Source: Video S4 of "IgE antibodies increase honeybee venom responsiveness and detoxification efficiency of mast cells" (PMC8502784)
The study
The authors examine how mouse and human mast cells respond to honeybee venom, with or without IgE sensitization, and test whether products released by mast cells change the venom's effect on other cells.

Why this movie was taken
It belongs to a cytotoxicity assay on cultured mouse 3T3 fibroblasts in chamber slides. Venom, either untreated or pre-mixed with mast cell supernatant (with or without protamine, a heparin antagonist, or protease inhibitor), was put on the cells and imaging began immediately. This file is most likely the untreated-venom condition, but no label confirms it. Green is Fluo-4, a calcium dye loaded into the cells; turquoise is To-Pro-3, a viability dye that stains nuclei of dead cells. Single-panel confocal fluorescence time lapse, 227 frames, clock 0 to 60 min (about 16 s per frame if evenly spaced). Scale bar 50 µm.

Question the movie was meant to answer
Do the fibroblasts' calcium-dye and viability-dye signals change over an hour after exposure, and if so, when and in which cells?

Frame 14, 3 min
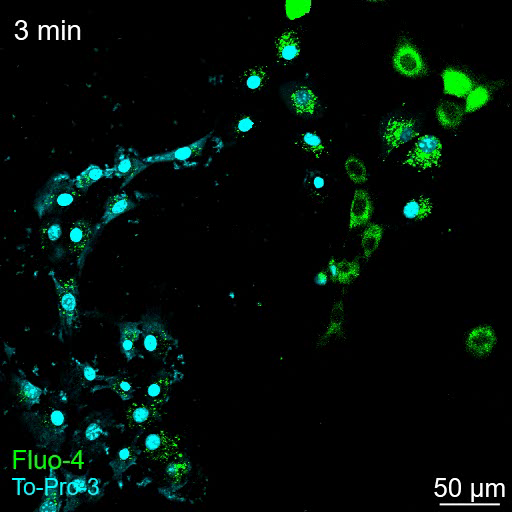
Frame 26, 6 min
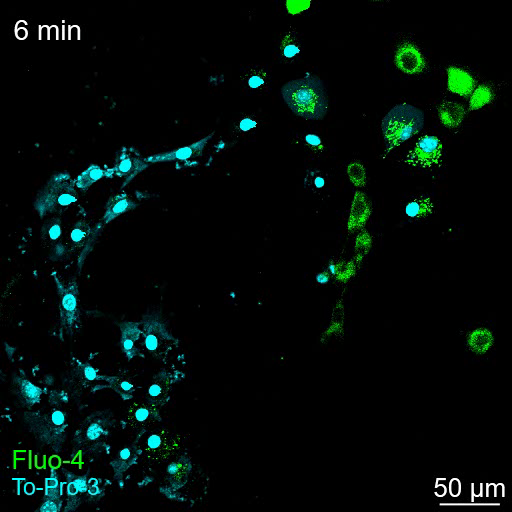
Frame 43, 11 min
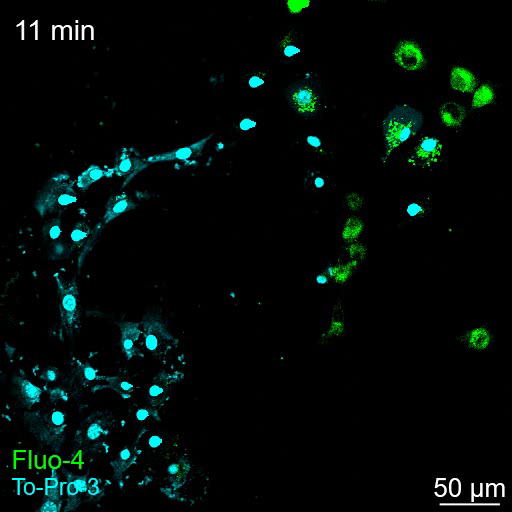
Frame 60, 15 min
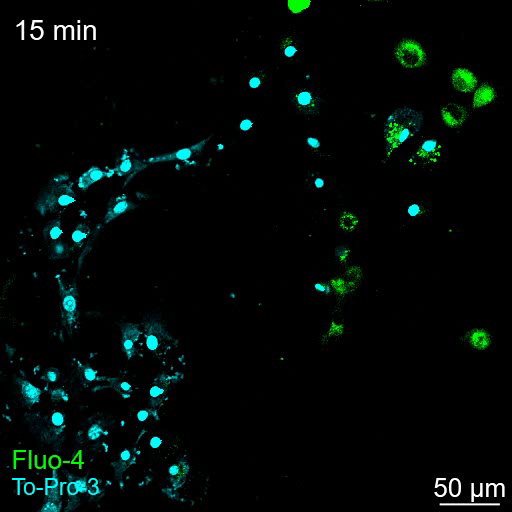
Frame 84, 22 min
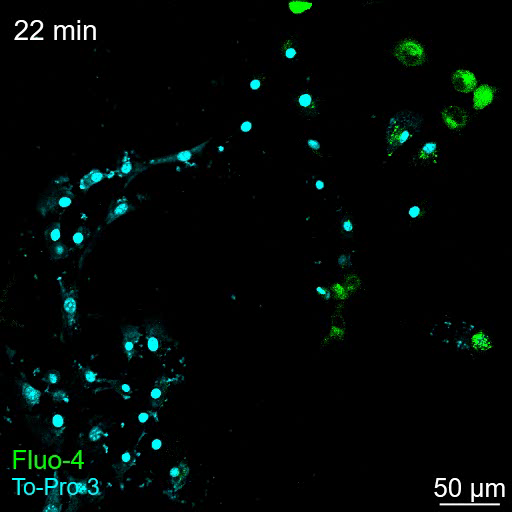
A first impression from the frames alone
A second, delayed breakdown in an already open cell: cytoplasmic haze drains as nuclear stain jumps and granules empty. This cell admits To-Pro-3 from the first minutes yet holds an even cytoplasmic haze and a spotted nucleus until about 10 min. By 13 min the haze is gone and the nucleus is uniformly bright, and by 15 min few granules remain. Its similarly hazy neighbour keeps a speckled remnant for the hour. Inference: small-pore leakage and wholesale loss of stained cytoplasm, probably RNA-rich, are separable stages; some haze-bound dye might also redistribute to DNA.

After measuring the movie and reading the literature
Two venom-leaky cells emptied abruptly, minutes later
In 2 of about 180 fibroblast nuclei surveyed after bee venom, the cell first let a small death dye in, kept a stained cell body for about 9 or 31 minutes, then lost that cytoplasmic stain within a few minutes while its nucleus stayed put; whether large molecules escaped was not tested.

What could not be tested comes first: there is no protein or size marker, RNA test or z-stack, so escape of large molecules and the cause of the break are inferences.

The observation itself is real. One fibroblast admits To-Pro-3 in the first minute and fills with smooth cytoplasmic stain until frame 35. Between frames 36 and 37 this reverses, falling from 46 to 9 by frame 44. The field does not drift or bleach, and the cell's own granules and nuclear edge stay sharp.

It is also rare. A survey of five movies found 182 dye-positive nuclear objects, 33 with cytoplasmic haze. Only two cells, this one and one in sm13, showed a genuine fast loss; two other detector hits were false. Most hazy cells in this movie fade slowly. The detector undercounts sm13, so these are not rates.

The sm13 cell is the stronger case. It loses diffuse Fluo-4 early, fills with To-Pro-3, rounds up, and breaks at frame 131-132, about 31 min after dye entry. Haze falls 54 to 22 while the outline stays constant, 973 to 942 px, and whole-cell stain falls by about 40% by frame 145.

The first reader needs correcting. The nucleus brightens as a ramp about 3 frames behind haze loss, partly by contraction, with saturation hiding the true rise (24% to 2.3-fold). Granules go about 11 frames later. The neighbour also loses haze from about frame 40, patchily, so it is not a non-breaking control. And the movie is Fig 6A row 3, protamine-treated supernatant, not untreated venom.

The simplest account is a small leak, then a larger breach that frees dye-binding cytoplasm, probably RNA. Evidence against a full swelling-and-bursting story: the sm13 cell's projected area shrinks before the break, and the first cell fades from one side, so collapse out of plane stays possible for it. Dye moving to DNA, or RNA digestion in place, also remain open.

The paper counts positive nuclei; in the passages read it does not discuss this, though Fig 6A shows the hazy sm13 cell at 15 and 30 min. Separable dye entry and large-molecule release, with swelling activating NINJ1, is established in mouse fibroblasts dying by other routes, and melittin causes both dye uptake and LDH release. What remains new is small: the per-cell delay after venom, n=2. Practically, 'To-Pro-3 positive' need not mean emptied. Cytosolic GFP, osmoprotectants and Ninj1-null cells would settle the mechanism.

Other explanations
1. That cell body alone leaves the focal plane or a bleb collapses (about 12%). For: A fades from one side, outline later shrinks, single plane. Against: granule and nuclear edges stay sharp; stable field; constant outline in sm13. Rise-fall order in A (Spearman -0.44) is weak either way: a perfect dome would give about -1, so the sign is as a dome predicts.
2. Dye moves from cytoplasm to DNA, little material lost (about 15% as sole cause; likely contributor). For: A's nucleus dims as haze rises and brightens as it falls. Against: sm13's nuclear mean rises only about 15-20%; whole-cell stain falls 88.8k to 51.7k (A) and 75.7k to 44.3k (sm13). Nuclear saturation weakens both.
3. RNA degraded in place (about 12%). Would also keep the outline. Against: sudden onset after a 31-min hold. Untested.
4. Drift, bleaching, splice, field focus (<2%): excluded by checks.
5. Protamine effect (<5% for the break): the movie is the protamine condition, but the break occurs once with protease inhibitor; protamine could explain the many other stained cytoplasms (23 of 33 hazy objects are in this movie).
6. Passive bursting versus active NINJ1-type rupture: sub-cases of the best explanation, not distinguishable.

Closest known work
Nearest: PMC10657445 (opened by passages; 2023). In MEFs small-dye uptake can occur without full LDH release; NINJ1 promotes large-molecule permeability in secondary necrosis and is activated by swelling. Same: staged permeability, mouse fibroblasts. Differs: regulated necrosis, population assays, marker-based; no venom.
PMC10987646 (opened by passages): in ferroptosis, early integrity loss precedes complete rupture. Same: stages. Differs: trigger and readout.
PMC5596576 (opened by passages): melittin causes Yo-Pro uptake and LDH release in macrophages. Same: main venom toxin. Differs: population level, order within a cell not followed.
PMC6294780 (opened by passages): single-cell pyroptosis, dye entry taken as rupture. Differs: no later stage in the passages read.
PMC5571175 and PMC3991669 (abstracts only): haemoglobin leakage; osmotic lysis by melittin pores.
Left as new: only the per-cell delay (9 and 31 min, n=2) after venom, seen through loss of cytoplasmic To-Pro-3. The searches did not find it; they match titles and abstracts only.

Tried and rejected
Drift, bleaching, duplicated frames, field defocus and local blur: rejected. Dome geometry by pixel rise and fall order: inconclusive for A. 'General feature of venom death': rejected, 2 of 33 hazy objects. B as a non-breaking control: rejected; B as a clean third break: also rejected (19% in 9 frames, patchy). Two extra detector hits (sm6, sm10) rejected by eye, and a weaker sm10 hit (35%) is a cluster of nuclei with no emptying cell. 'Nuclear jump' as pure uptake: rejected (contraction, saturation). 'Granules empty' in the same step: rejected, about 11 frames later. Swelling before the break in sm13: not supported by projected area.

